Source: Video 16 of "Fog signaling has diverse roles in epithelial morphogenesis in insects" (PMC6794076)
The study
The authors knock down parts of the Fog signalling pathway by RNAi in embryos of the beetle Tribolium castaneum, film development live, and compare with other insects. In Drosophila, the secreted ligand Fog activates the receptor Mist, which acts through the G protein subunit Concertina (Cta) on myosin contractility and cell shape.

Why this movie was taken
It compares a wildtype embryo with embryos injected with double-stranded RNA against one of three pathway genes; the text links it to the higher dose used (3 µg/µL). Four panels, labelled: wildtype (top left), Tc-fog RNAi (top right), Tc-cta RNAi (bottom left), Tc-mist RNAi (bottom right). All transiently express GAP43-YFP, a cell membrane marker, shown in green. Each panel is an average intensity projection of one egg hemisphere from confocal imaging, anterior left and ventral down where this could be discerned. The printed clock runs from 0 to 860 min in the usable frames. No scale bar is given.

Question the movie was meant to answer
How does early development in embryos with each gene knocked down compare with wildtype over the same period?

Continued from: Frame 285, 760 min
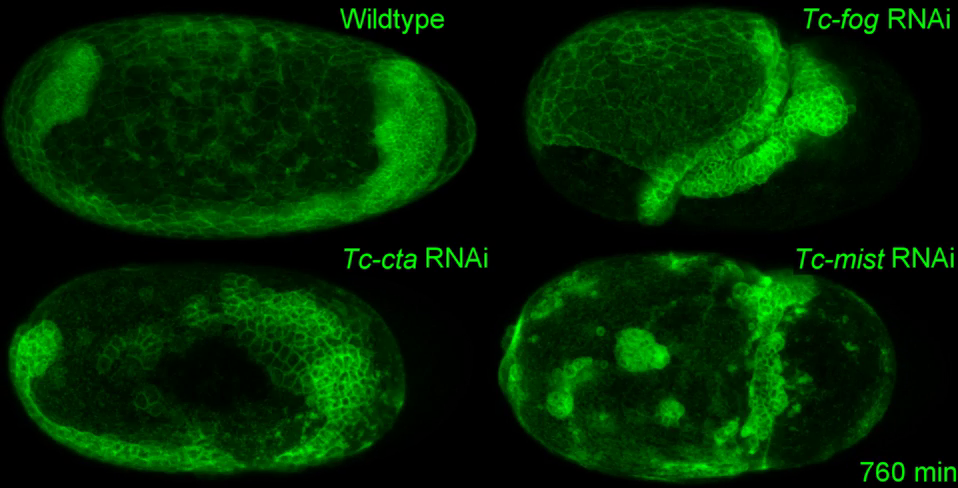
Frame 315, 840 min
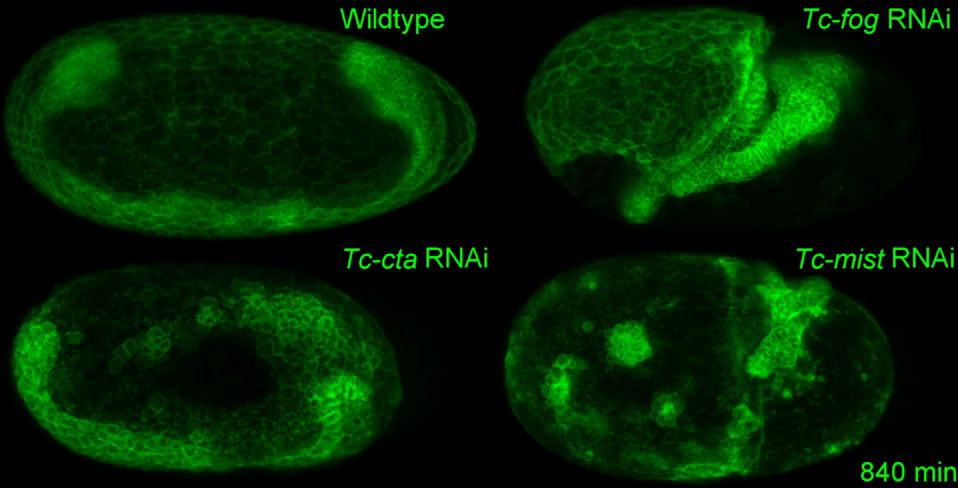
The *Tc-mist* posterior strip loses its ventral connection and shortens. Its ventral end barely touches a few rounded cells at 780 min, hangs by a thread at 800 and is clear of them by 820. It withdraws dorsally by roughly 4% of egg length in each 20 min step, becoming a compact, polygonal flap whose free end swings posteriorly. Such slow, continuing withdrawal looks more like sustained contraction or compaction than a single elastic snap, although a brief recoil between frames would be missed. Faint membrane lines stay behind, perhaps creases at the yolk surface. Cell-cell adhesion thus survives locally, though anchorage and sheet continuity do not.

The wildtype germband keeps extending under the serosa: its posterior end narrows and its tip advances anteriorly along the dorsal side, while the head lobe shifts dorsally. Rotation may contribute.

The *Tc-fog* everted mass lengthens into a band along the groove, with many cells elongated across it. Extension-like rearrangement may therefore proceed outside the yolk, although stretching or tilting could look alike. The serosa-like sheet's ventral edge becomes concave, so its hole remains open.

In *Tc-cta*, the anterior clump and ventral band thicken into one continuous tissue and a dense posterior patch curves toward it, while dorsal cells round up and scatter. Condensation continues, but the hole persists.

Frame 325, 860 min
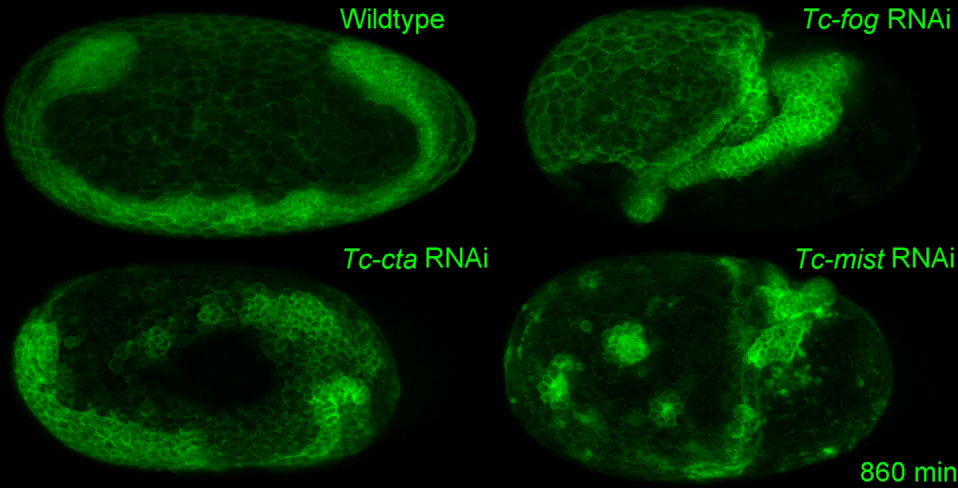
The wildtype germband keeps extending within the enclosing serosa. Its posterior tip creeps farther anteriorly along the dorsal side and the head lobe reaches back toward it, while the ventral band thickens and its inner edge becomes scalloped. The bulges could be early segmental swellings, but they are few and uneven, so turning of the band may instead be exposing its edge.

The *Tc-fog* germ rudiment stays everted, with only slight tightening of its outline; the hole beside its serosa-like sheet stays open. *Tc-cta* cells remain in dense anterior-ventral, posterior and dorsal patches around the hole. The anterior-ventral band broadens, but its link to the posterior patch looks sparse. The detached *Tc-mist* flap shortens and bunches into a compact lobe, set off by a cleft from the tissue above it, consistent with continued contraction and cohesion.

By the end, only wildtype has an enclosed, extending germband. *Tc-fog* best shows condensation without normal internalisation; early sheet gaps in *Tc-cta* and *Tc-mist* confound later defects, and one egg per condition cannot exclude injection damage.

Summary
Tribolium nuclei divide within the yolk, reach the surface and are enclosed by membrane to form one epithelium. Regulated contraction, adhesion and cell rearrangement then shape it into serosa and germ rudiment. The wildtype egg divided at the surface around 40, 80 and 160 min and formed a nearly continuous blastoderm by 220. Its posterior indented by about 340 and folded at 420, while the serosa spread and closed the ventral window between 500 and 540. The enclosed germband then extended to 860.

All three knockdowns populated the surface and divided. *Tc-mist* trailed wildtype by 60 to 80 min to 220; *Tc-fog* and *Tc-cta* began 80 to 100 min late and trailed by about 140 by their division near 300. Gaps persisted in the *Tc-fog* and *Tc-cta* sheets from about 220 min. *Tc-mist* first made a near-continuous sheet, divided again by 320, opened a posterior hole from 360 and fragmented by 540. *Tc-fog* anterior cells widened from about 540, and its posterior cells condensed into an everted cup (600 to 680) and a folded external mass. *Tc-cta* cells condensed around an enlarging hole. *Tc-mist* left clumps and a strip that lost its ventral attachment near 800 and slowly shortened.

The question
Partly answered. Energid arrival, division and local membrane formation continue in every knockdown, but each blastoderm fails to stay continuous (220 min for *Tc-fog* and *Tc-cta*; 360 to 540 for *Tc-mist*). None encloses a germ rudiment, whereas wildtype does by 540. *Tc-fog* best suggests a folding defect, because its cells condense but evert (660, 860); even its 140 min lag leaves ample time to fold and close. This supports needs for the pathway in blastoderm integrity and probably in later internalisation. Gaps, holes or fragmentation also appear in most additional eggs shown for these three genes in the same study, which argues against a single damaged egg, but their severity varies widely. In *Tc-cta* and *Tc-mist*, early gaps confound the later defects. Unequal lags, one egg per gene here and no injection control limit the comparison, and the surface view cannot show basal closure or mesoderm.

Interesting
1. The *Tc-fog* germ rudiment condenses, everts and is pinched at a folding border, while anterior cells still widen more than twofold in surface area. Condensation, serosal widening and border contraction may not need full Fog signalling, which might instead bias folding inward. Moderate confidence: another *Tc-fog* egg in the study, with only small posterior holes, also pushes out a posterior cup yet later forms a germband under its serosa, so eversion does not need a large hole but can be overcome. Test: image myosin and cross-sections at lower doses that leave the blastoderm intact.

2. *Tc-fog* cells close a small gap by 540 min, leaving elongated cells pointing to one spot, yet a larger hole persists. Wound-like closure may work without much Fog but fail above some hole size. Low to moderate confidence. Test: laser-cut holes of graded size in wildtype and knockdowns, with actin and myosin reporters.

3. *Tc-mist* closes gaps by 220 min, then its cells nearly double in surface area (320 to 440) before the sheet fragments. Late fragmentation of a near-continuous sheet recurs in two of four further *Tc-mist* eggs, but regional break-up also occurs in some *Tc-fog* and *Tc-cta* eggs, so it is probably not specific to Mist. A thinly populated sheet may stretch until it tears, or cells may be dying. Low confidence. Test: score many eggs with independent, non-overlapping dsRNAs, measured knockdown, control injections, cell-death markers and double RNAi.

